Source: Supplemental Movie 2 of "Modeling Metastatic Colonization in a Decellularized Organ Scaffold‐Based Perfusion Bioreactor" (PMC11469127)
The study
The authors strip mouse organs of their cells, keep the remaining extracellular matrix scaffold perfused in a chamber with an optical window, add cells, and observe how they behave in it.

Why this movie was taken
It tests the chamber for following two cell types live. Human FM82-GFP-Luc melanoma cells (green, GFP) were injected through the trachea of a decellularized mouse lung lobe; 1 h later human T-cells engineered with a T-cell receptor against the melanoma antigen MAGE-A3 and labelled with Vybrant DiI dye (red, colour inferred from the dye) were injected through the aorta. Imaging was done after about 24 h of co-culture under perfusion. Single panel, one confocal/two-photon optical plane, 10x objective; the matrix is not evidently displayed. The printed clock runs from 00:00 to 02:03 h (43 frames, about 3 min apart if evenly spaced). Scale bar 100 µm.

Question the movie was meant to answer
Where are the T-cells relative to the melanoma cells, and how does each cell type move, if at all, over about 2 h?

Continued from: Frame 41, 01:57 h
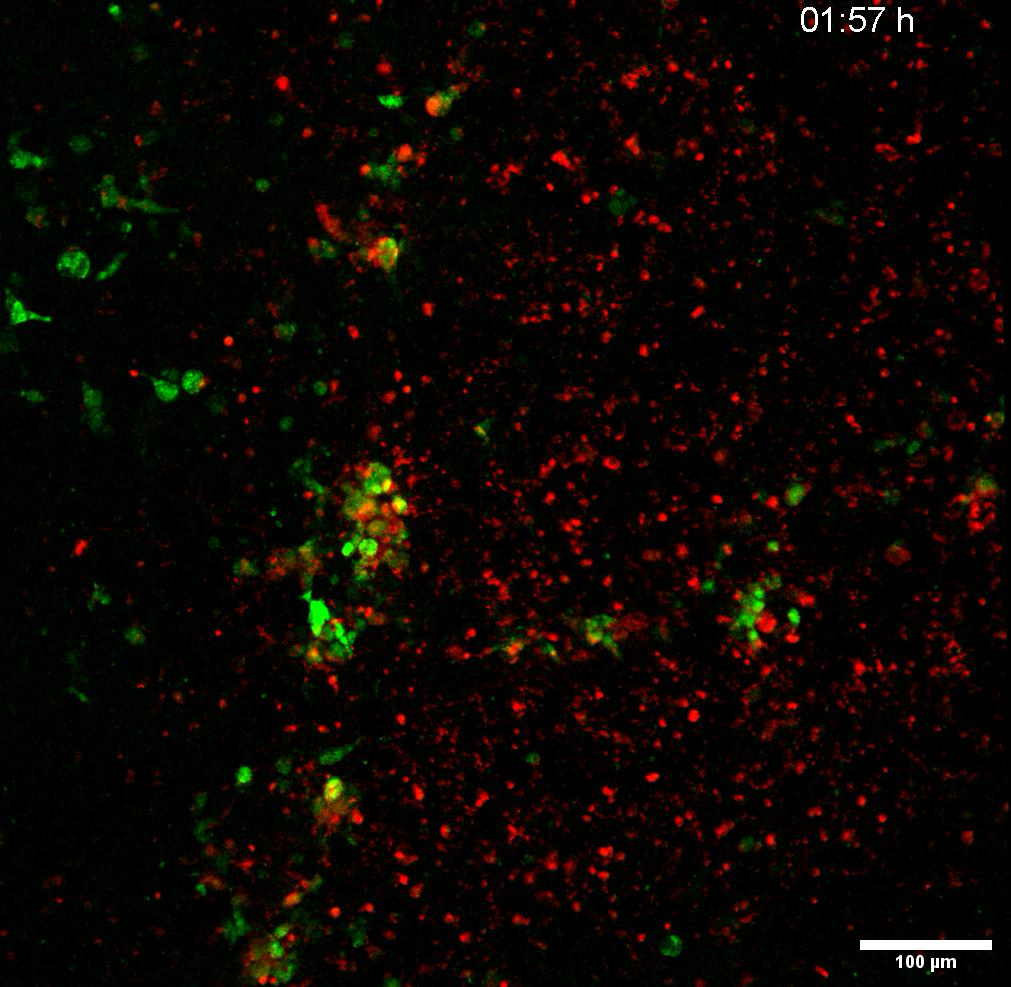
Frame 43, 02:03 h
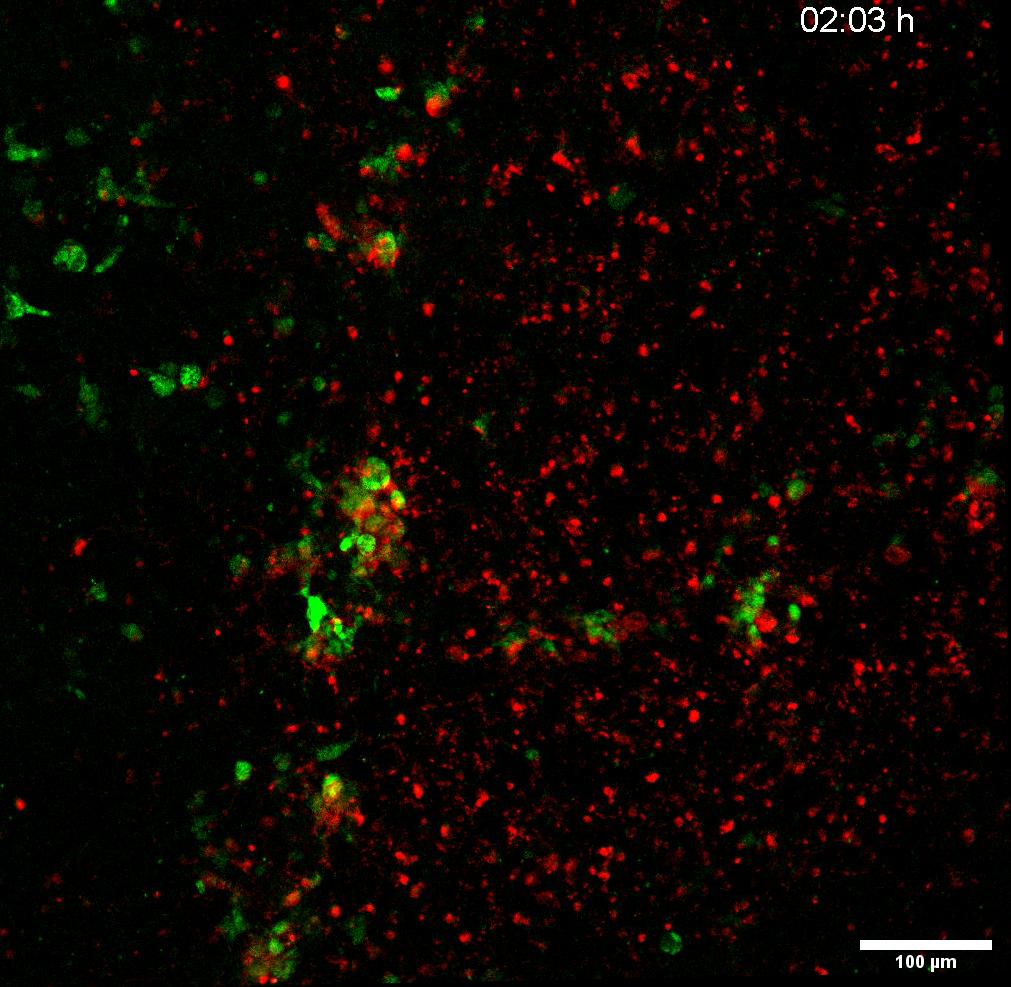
Neither cell type clearly changes its behaviour in these last minutes. Between 02:00 and 02:03, GFP signal shifts together by about 2–5 µm while DiI bodies stay put. Dozens of melanoma cells would not step the same way at once, so this is probably a slip between the two channels' scans. It matters for reading contact: in the older T-cell–melanoma pair, overlapped labels now fall side by side, but the two channels had kept a steady alignment until this frame, so the pair has probably not separated. The earlier closing of the gap between its labels was not caused by this slip, although overlap in one plane still cannot prove contact or dye transfer.

The brightest central melanoma cell keeps its pointed process, the lobed cell in the sparse region has not recovered its round form, and the older pair keeps its GFP. One DiI-labelled body appears in empty matrix at the sparse edge by 02:00 and remains there; it could have crawled, drifted or entered the plane.

Over two hours, melanoma cells mostly reshaped around fixed positions. Most T-cells stayed arrested, near tumour cells or not, while a small minority crawled, the fastest clear example at about 3 µm per minute. Neither antigen-driven arrest nor killing is demonstrated.

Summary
Melanoma cells and T-cells entered an empty lung matrix by airways and vessels, so what remains of the basement membrane probably lies between many of them. After about a day, most melanoma cells that could be followed were anchored but mechanically active. The brightest central cell lost its long arm between 00:14 and 00:47, was blunt at 01:04, regrew a short process by 01:22, blunted at 01:39, and pushed out another from a different edge by 01:57, while its body stayed in place. Such cycles fit actin-driven protrusion alternating with adhesion release and actomyosin contraction. Two cells contracted into compact forms by 01:57, and one round cell broke into dim lobes at about 01:48–01:54.

About nine in ten trackable T-cells moved less than 5 µm in each interval, including cells far from tumour. Arrest therefore need not reflect antigen recognition; confinement, missing cues or poor viability could explain it. A few per cent did crawl: the clearest covered about 90 µm from 00:35 to 01:07, at close to 3 µm per minute, passing over a faint melanoma cell without stopping. One T-cell–melanoma pair lasted from 00:00 to 02:03 with its GFP largely kept. Killing was not demonstrated.

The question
The movie answers partly. T-cells are widespread, many far from melanoma cells, and some share mixed clusters with them; several spread melanoma cells lie where T-cells are sparse (00:00). Melanoma cells reshape around fixed positions, as 00:32, 01:04, 01:39 and 01:57 show. Most trackable T-cells stay put from 00:00 to 02:03, while a small minority elongates, crawls and stops. In the sparse region one crosses the matrix (00:35–01:07) and another moves about 10 µm and then halts at a melanoma process (01:22–01:25). One optical plane cannot follow the smallest specks, separate every arrival from entry into focus, or prove contact, and DiI fades by about a quarter, which hides faint bodies. The slip between channels affects only the last frame. Recognition and killing remain unanswered.

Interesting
1. A melanoma cell in the sparse region stays round for most of the movie, then becomes lobed at about 01:48–01:54 and loses roughly half its GFP, with no T-cell attached. It could be dying from culture stress or earlier damage, or re-spreading. The breakup is clear, its cause uncertain. A viability dye, a caspase reporter and tumour-only controls would help.

2. A T-cell-sized DiI body arrives beside a dim melanoma cell at 00:47 and DiI signal remains there at 02:03, while that cell becomes rounder and more than twice as bright. This could be a stable synapse, chance adhesion or a cell contracting into the plane. I have moderate confidence in proximity, low in recognition. Calcium and caspase reporters, with MAGE-A3-negative tumour or receptor-negative T-cell controls, would help.

3. Some DiI-labelled bodies look larger than lymphocytes, including the roughly 14 µm one in the lasting pair and a ring-like one near the distant cluster from 00:14 onward. They could be swollen T-cells, aggregates or melanoma cells carrying transferred dye. Confidence is low; CD3, melanoma and nuclear staining would identify them.

